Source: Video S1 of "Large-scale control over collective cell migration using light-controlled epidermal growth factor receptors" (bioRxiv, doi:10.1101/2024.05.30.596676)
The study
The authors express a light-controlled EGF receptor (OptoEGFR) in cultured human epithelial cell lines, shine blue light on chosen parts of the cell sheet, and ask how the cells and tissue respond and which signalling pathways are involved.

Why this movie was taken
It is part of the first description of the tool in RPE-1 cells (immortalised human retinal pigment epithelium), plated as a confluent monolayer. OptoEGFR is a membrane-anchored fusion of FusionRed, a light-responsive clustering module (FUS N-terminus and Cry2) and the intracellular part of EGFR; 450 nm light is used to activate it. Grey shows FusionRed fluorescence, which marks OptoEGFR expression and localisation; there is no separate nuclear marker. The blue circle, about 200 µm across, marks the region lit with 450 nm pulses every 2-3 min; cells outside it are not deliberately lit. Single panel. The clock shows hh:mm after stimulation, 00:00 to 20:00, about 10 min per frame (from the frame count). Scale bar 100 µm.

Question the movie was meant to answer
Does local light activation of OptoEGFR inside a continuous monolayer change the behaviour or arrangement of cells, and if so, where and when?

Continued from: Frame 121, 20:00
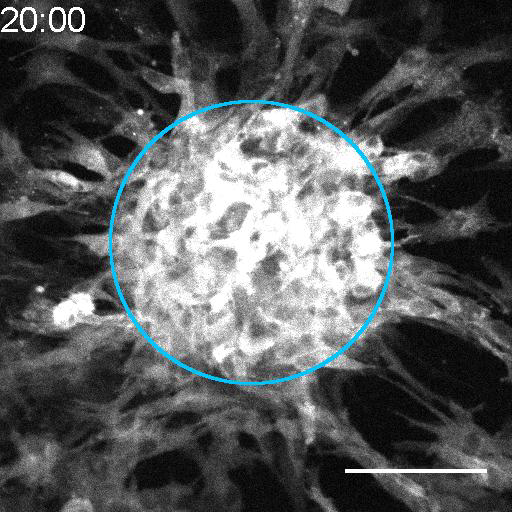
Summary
Blue light clusters OptoEGFR through its Cry2/FUS module, which should activate the EGFR kinase domains without ligand; repeated pulses should sustain signalling. The RPE-1 sheet begins continuous, with spindle cells running past the patch (00:00). Tissue on the right starts creeping in within the first hour, and by 02:00 unlit cells shift inward from both left and right. By 03:00 inflow averages about 5 µm per hour around the patch, and about 11 on the right; individual cells can advance at about 0.5 µm/min, leaving retraction fibres. By 06:30 the patch is crowded and OptoEGFR-bright while the surroundings darken and open. Lagging cells at upper right and above join by 08:40-10:30, and the outer sheet becomes radial strands. Near 12:20-12:40 the mass retracts about 25 µm from its right border; arrivals refill most of that space by 13:50, and this margin keeps remodelling until about 15:40. A bright margin cell is briefly displaced outward at 16:20-18:20. Packed cells keep changing shape, from cobbled to curved bundles (16:10) and back, while inflow continues to 20:00.

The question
The arrangement changes, and the movie answers where and when clearly. Cells accumulate in the lit patch, and unlit neighbours out to roughly 70-80 µm beyond its edge, the limit of view on most sides, move or stretch toward it. Inflow begins in the first hour, lies on opposite sides by 02:00 and lasts to 20:00, though unevenly: the lower left contributes little early on. Comparing 00:00, 06:30, 10:30 and 20:00 shows it best. Mean OptoEGFR signal rises by about two thirds inside and falls by about a third in the outer sheet; thickness and receptor redistribution also affect brightness, but tracked inward movement supports accumulation. The match to the circle strongly suggests that light guides the response. This movie alone cannot give the cause, having no unlit, kinase-inhibited or light-off condition. The same paper's companion movies help: no comparable spot forms in unlit tissue or with the EGFR inhibitor gefitinib or the PI3K inhibitor PI-103, whereas spots form with MEK, Akt or PKC inhibitors. So receptor kinase activity and PI3K signalling are probably required.

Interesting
1. Unlit cells form radial chains separated by widening openings (10:30, 20:00). Something is probably passed from cell to cell; I am moderately confident. Companion spots still form with the sheddase inhibitor TAPI-1, which argues against shed EGFR ligands, and the authors report no faster outgrowth toward a lit tissue across a gap, which argues against a long-range attractant. They also form with a myosin inhibitor (N-blebbistatin), so strong myosin II contraction may not be needed and crawling of mechanically coupled cells is a good alternative. Laser-cutting a chain, traction microscopy, or disrupting junctions only in unlit cells would test this.

2. The mass largely stops at the light boundary, despite its temporary retraction. Arriving cells may be activated on crossing and then retained; low to moderate confidence, as crowding could also hold them. Tracking nuclei with a live Erk or PI3K reporter, mixing in receptor-free cells, and moving or switching off the light would test it.

3. Cells inside lose their long spindle shapes and repeatedly open and close dark areas. They probably become taller or layered while remaining mobile; I am moderately confident about crowding, but less so about layering. Confocal stacks with nuclear and membrane markers would resolve it and tell real gaps from low expressers.

